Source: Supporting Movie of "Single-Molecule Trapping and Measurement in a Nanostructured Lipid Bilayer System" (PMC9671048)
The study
The authors coat the walls of silicon dioxide/glass nanoslits (gap about 75 nm) with negatively charged supported lipid bilayers, for use in electrostatic trapping of single molecules. No cells are involved.

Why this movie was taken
It is part of the work on how the coating forms. A suspension of small lipid vesicles (POPC with negatively charged POPG, nominally 20% in the matching figure, plus a small amount of fluorescent Rhodamine-DHPE) is flushed through the slits at pH 3.5 and 100 mM NaCl, typically at about 80 µm/s. Green is Rhodamine-DHPE, so it reports where labelled lipid is. Wide-field fluorescence, top view: several parallel slits, each about 5 µm wide, run vertically. One wall of each slit carries an array of round indentations ("pockets"), about 160 nm deep and about 250 or 370 nm in radius; the opposite wall is flat, and both walls contribute signal. No clock or scale bar; the frame interval is not stated.

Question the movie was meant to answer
How does lipid signal change along the slits over time, and how does it compare at the pockets and on the flat surface?

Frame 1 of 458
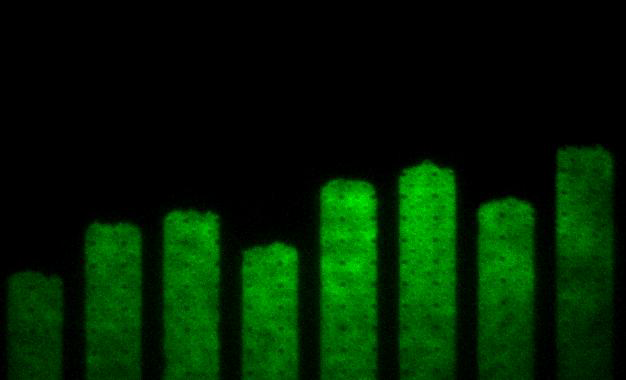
Small vesicles of POPC and anionic POPG are coating the silica walls of parallel nanoslits, and the aim is a continuous negatively charged bilayer on both walls that also follows the pockets. On silica generally, vesicles adsorb, rupture and merge into a fluid bilayer. Here pH 3.5 protonates many surface silanols and 100 mM salt screens charge, so the repulsion that would keep anionic lipid off the glass is weakened; on glass, DOPC vesicles also fuse at lower coverage when the pH is low [PMC7240632]. The movie will test how the coating advances and whether it bends into the pockets.

Coating is already partly done: Rhodamine-DHPE fills one end of every slit, presumably the vesicle entry side, and stops at a sharp, slightly ragged front. No lipid is detectable ahead, although the display is cut to black there, so sparse vesicles would be missed. So abrupt an edge suggests that lipid is captured at or behind the front, or that the bilayer itself spreads; one frame cannot separate these. The fronts have reached different distances, spread over about 11 µm, so supply or starting time probably differs between slits.

Within the coated zone, the pockets are darker than the flat surface, the wider ones by about 30% at their centres and the narrower ones between them by about 15%. A lined pocket should add membrane area, while a wholly bare pocket facing a coated wall should lose about half its signal. The dimming fits neither simply, so partial lining or pocket optics are both possible.

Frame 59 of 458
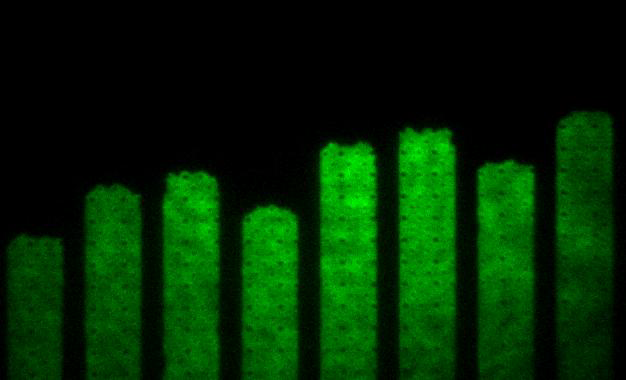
The lipid coating is lengthening steadily in all eight slits, each front gaining roughly two-thirds of a slit width: 3.1 to 3.4 µm in seven of them and 3.0 µm in the farthest-advanced one. Because leading and lagging slits otherwise advance almost equally, their offset probably reflects earlier entry or wetting history, so a current supply difference now looks less likely.

At the stated flow speed, liquid would cover this distance in about 0.04 s, so the front almost certainly lags far behind the liquid. Yet no labelled lipid is detectable ahead, which fits bare silica at the edge capturing incoming vesicles and supply setting the pace. On planar silica elsewhere, a bilayer front instead sweeps at about 1.4 µm/s through vesicles already adsorbed ahead of it [PMC11869362]; no such layer shows here. Bilayer sliding forward, fed by vesicles fusing behind, remains possible.

The edge keeps changing between bulges and notches without growing a lasting finger, so local leads are evened out. Signal reaches about 85% of its final level within half a micrometre of the edge and gains the rest over about 2 µm. That tail may be out-of-focus light, since a similar one lies inside the slit's side walls, so the flat surface is probably near-completely coated on arrival. Newly passed pockets are dark immediately and older ones stay dark, so any slow filling is not yet evident.

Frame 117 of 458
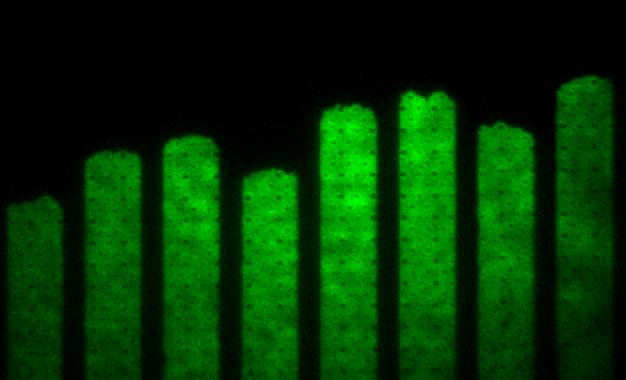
The bilayer coating keeps advancing at the same pace: every slit gains another two-thirds of a slit width, about 3 µm, over the same number of frames as before. A bilayer spreading from a distant lipid store would be expected to slow as drag grew along its length, so the steady pace favours vesicles delivered by flow and captured near the edge. This is not decisive, because the added length may be small beside coated slit outside the view.

The leading edge repairs its own irregularities. In one of the far-advanced slits, a deep notch near frame 69 has closed by frame 78, and another has just opened; bare silica in a recess probably captures lipid from both sides.

Brighter patches behind the front stay in place as it advances, so they more likely reflect illumination or slit optics than extra lipid. Rhodamine-DHPE signal remains lower at pockets, both old and newly passed, with no filling evident.

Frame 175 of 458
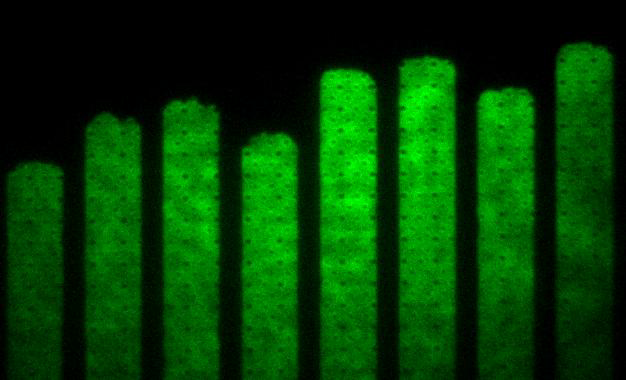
The bilayer coating advances at almost the same pace, each front gaining about 3 µm, but six of the eight gain slightly less than in the interval before. The eight together average about 3% less than at the start. This is a first hint of slowing, too small to separate a falling vesicle supply from drag along a lengthening bilayer.

The notch in the second-farthest front closed by frame 127. It had opened because its base nearly stopped while the edge on either side kept going; the base then advanced about twice as far as the neighbouring edge. So lipid can cover bare silica faster than the average front moves. This suggests that vesicle supply, more than the rate of rupture or spreading, sets the overall pace. The energetic cost of exposed bilayer edge could also pull notches shut. A lagging slit has now opened a notch of its own.

Both walls appear to coat nearly in step: if one led, a half-bright strip should precede the front, and none is obvious. Across the 75 nm gap, the walls probably draw on the same vesicles.

Newly passed pockets are dark from the start and older ones have not visibly filled.

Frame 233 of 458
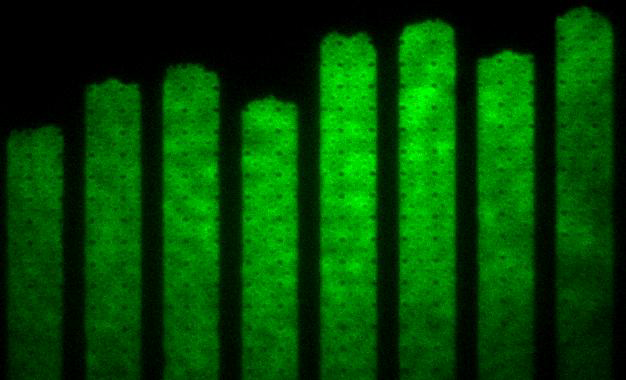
The bilayer coating keeps extending: all eight fronts gain about 3 µm again, now about 3% less than in the first interval, although the longest coated stretch leads the shortest by about 10 µm. Near-equal gains despite different lengths suggest that vesicles pass over finished bilayer with little loss and are used mainly where silica is still bare. The anionic POPG in the bilayer probably helps by repelling incoming vesicles, at least weakly in 100 mM salt. The farthest front stays the slowest, by about 6%, and hidden coated length upstream could mask any wider length dependence.

The notch carried over in the second slit closes within about ten frames, while the front advances only about 0.5 µm. In the seventh slit a notch persists from about frame 185 to 207: its base barely moves for about 12 frames, then outruns the neighbouring edge. A shallow dip later opens in one of the leading slits. So roughness begins where the edge stalls but does not grow, as expected if each recess soon recaptures lipid. Fronts are usually rounded back at both side walls, by about half a micrometre on average, perhaps because the edge is pinned or poorly supplied there.

Newly covered pockets again show less Rhodamine-DHPE signal than the flat surface from the outset, without clear later filling.

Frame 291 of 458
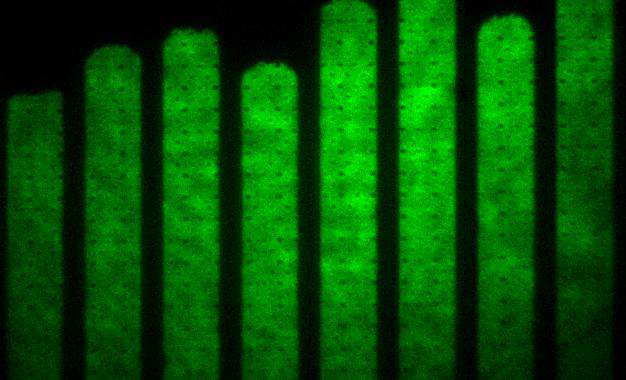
The bilayer coating keeps lengthening, each front well inside view gaining about 3.1 µm, and the two farthest coated stretches now extend past the field. The same slits gained about 3.3 µm in the first interval, so the advance has slowed by 4 to 5%. Vesicle delivery over a long silica stretch still fits, if supply is falling slightly. One possible reason is that bilayers thin the 75 nm gap and so raise its resistance to flow; drag on a spreading bilayer with a long hidden coated stretch would look similar.

The edge near the side walls lags and then partly catches up. In the shorter slit among the middle ones, the front is domed by frame 252, with its corners about 0.8 µm behind, almost flat by 266 and domed again by 291. The second slit is more strongly domed from about frame 255 to 275, its corners over 1 µm behind. Some lag is present almost all the time in every slit, so the side walls seem to hold back the bilayer edge repeatedly, and bare silica at the corners then captures lipid. A notch opening in the third slit around frame 272 has likewise closed by 281.

Newly covered pockets still show less Rhodamine-DHPE signal than the flat surface, and older ones have not brightened, so bare pocket walls and pocket optics remain unseparated.

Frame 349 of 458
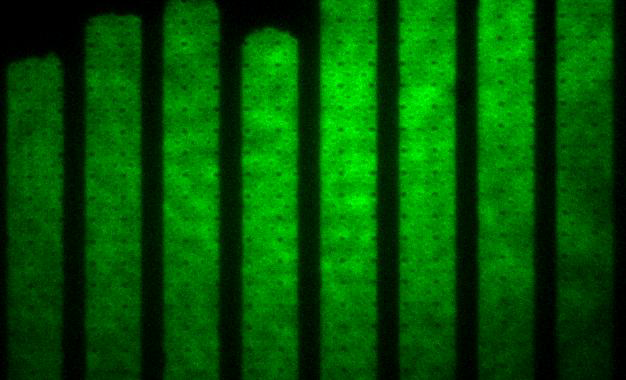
The bilayer coating keeps advancing: the shorter stretches each gain about 3 µm, the third reaches the field edge, and the fifth and then the seventh front have left view. The three fronts still measurable throughout gain about 6% less than in the first interval, so supply of vesicles to bare silica appears sustained but slightly weaker, or drag slightly greater.

The front's edge keeps healing. The second slit's domed front becomes ragged by frame 301, fills back and is nearly flat by frame 349, while its neighbour two slits along flattens by 301 and then domes again.

This sharpens the pocket question. Bare silica in a front notch fills within some ten to twenty frames, yet pockets well behind the front remain dim after hundreds of frames, and at any moment old and newly passed pockets are about equally dim. Pockets wider than 500 nm should admit small vesicles, and elsewhere vesicle fusion has lined silica-coated wells only about 100 nm wide [PMC6369594]. If the pockets were simply bare silica, capture there would be expected too. Either the bilayer is hindered from bending over the rim, or the pockets are already lined and optical effects at their depth reduce Rhodamine-DHPE signal.

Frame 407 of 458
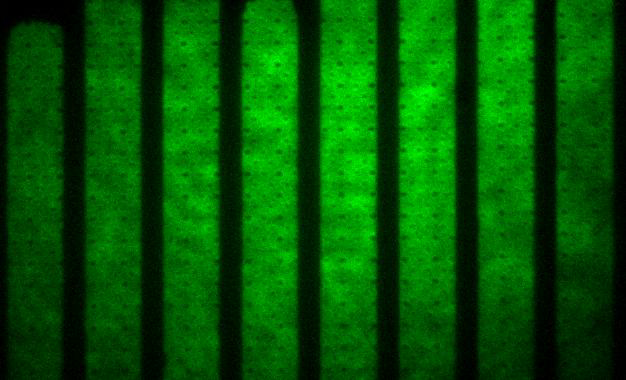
The bilayer coating is still advancing: the shortest stretch gains about 3 µm, the second slit's front leaves view by about frame 380, and the fourth's has nearly reached the field edge all along its width by frame 407. The slowest-starting slit has therefore not sped up to catch its neighbours; its gain is now about 7% below its own first interval. That fits a similar, slightly falling vesicle delivery to each slit and an inherited lag.

The edge in this last slit is persistently lopsided. The corner away from the neighbouring slits trails the middle of the front by about 0.4 µm at frame 349 and 0.9 µm near 392, then recovers partly to 0.4 to 0.6 µm by 402 to 407, while the other corner stays closer. So this side wall probably holds back the bilayer edge locally, and bare silica there captures lipid only with a delay, yet the lag does not grow without limit.

Behind the front, the Rhodamine-DHPE signal shows no build-up, suggesting that arriving vesicles do not pile up on finished bilayer. Pockets remain dimmer. A flat bilayer simply bridging their mouths would carry about as much label as the surrounding surface, so bridging alone would not explain this; missing lipid or pocket optics still could.

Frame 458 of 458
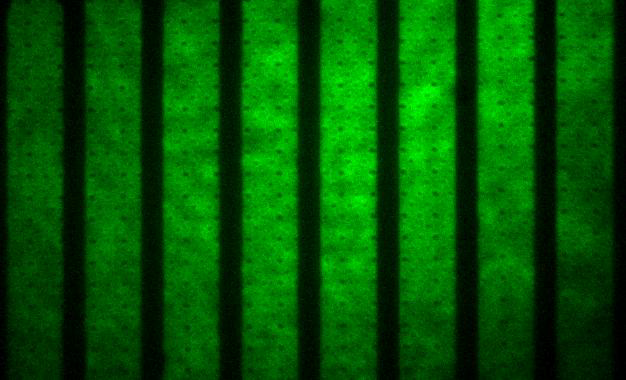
The last visible front finishes coating the imaged stretch, so Rhodamine-DHPE now lines all eight slits across the field. The shortest coated stretch covers its remaining 2 µm or so by about frame 447, at about the pace of the previous interval and some 7% slower than at the start. The edge roughens near frame 424 and rounds off by 433, again without growing a finger. Near-steady advance to the end still favours capture of flow-delivered vesicles at bare silica, although bilayer spreading fed from behind is not excluded.

Signal behind the front shows no rise; it ends a few per cent lower than it was early on, probably through slow bleaching or focus loss. The pockets stay dimmer throughout, and their total deficit does not shrink. For these dimensions, fully lining a pocket should raise the combined lipid area of both walls about 1.4- to 1.6-fold, whereas leaving it wholly bare should cost about half the signal over its mouth. The deficit is only about a third of that bare-pocket loss, if both walls contribute equally and the display is linear. Wholly bare pockets therefore look unlikely on that reading; partial lining, or lining dimmed by interference at the deeper floor, fits better.

I have called the coating a bilayer throughout, but this label shows only where lipid is; continuity and fluidity would need a test such as photobleaching recovery.

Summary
Rhodamine-DHPE-labelled lipid coats the slit walls as a sharp front moving away from the presumed vesicle entry. Low pH and salt probably let anionic POPC/POPG vesicles attach to silica and rupture into bilayer. At frame 1 all eight slits are partly coated, their fronts spread over about 11 µm. Each front at first gains 3.0 to 3.4 µm per 58 frames. The farthest two leave view by frame 291, others follow, and the shortest coated stretch finishes its visible 24 µm by about frame 447. Notches open where the edge stalls, then close as it catches up, usually within some 20 frames and without lasting fingers. The edge also trails at both side walls by about half a micrometre on average.

The advance is nearly steady but slows in all eight slits: the shortest stretch drops by about 7%, from 3.27 to 3.04 µm per 58 frames. Flow-fed capture at bare silica, with supply falling slightly, remains my favoured mechanism. Bilayer spreading limited by drag could give the same slowing if the coated stretch were roughly 250 to 300 µm long, mostly out of view. The label shows lipid, not bilayer continuity.

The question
The movie answers this partly. The change along the slits is clear: between frames 1 and 447, lipid signal appears abruptly at a moving front, with none detectable ahead (the display is cut to black there) and no build-up far behind; by frame 458 the whole view is coated. The comparison at pockets is also clear as signal: they are dimmer than the flat surface from when the front passes, by about 30% at the centre of the wider ones and 15% for the narrower ones early on. They do not fill; later their dips become slightly shallower but broader, as focus softens, and the total deficit does not shrink. What this means for lipid is unresolved. A fully lined pocket has more membrane and should be brighter, but a wholly bare one should be dimmer than seen, losing about three times as much. Partial lining, or interference or collection at the deeper floor, could explain the result.

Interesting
1. Incoming vesicles seem to distinguish bare silica from finished coating. In a 75 nm gap they should meet the walls often, yet lipid neither accumulates behind the front nor visibly escapes ahead. Electrostatic repulsion by POPG could contribute. Moderately sure, if flow delivers the lipid. Test: vary POPG and salt, and track single, differently labelled vesicles.

2. The front smooths itself. Stalled stretches later move faster than the average front, and the stalls do not cluster at pockets. Recesses may capture lipid from several sides, or exposed bilayer edge may pull closed. Sure of the healing, unsure of the cause. Test: stop or dilute the vesicle supply mid-run. Continued closure would favour bilayer flow, and bleaching a band behind the front would show whether lipid slides forward.

3. Seven slits keep speeds within a few per cent despite different coated lengths, so their offsets probably record earlier wetting or entry times; the farthest front is slower by about 6 to 8%. All slow together with time, which hints at a shared cause such as falling flow, perhaps because bilayers narrow the gap. Fairly sure of the slowing, less of history or cause. Test: film from first entry and measure flow in each slit.

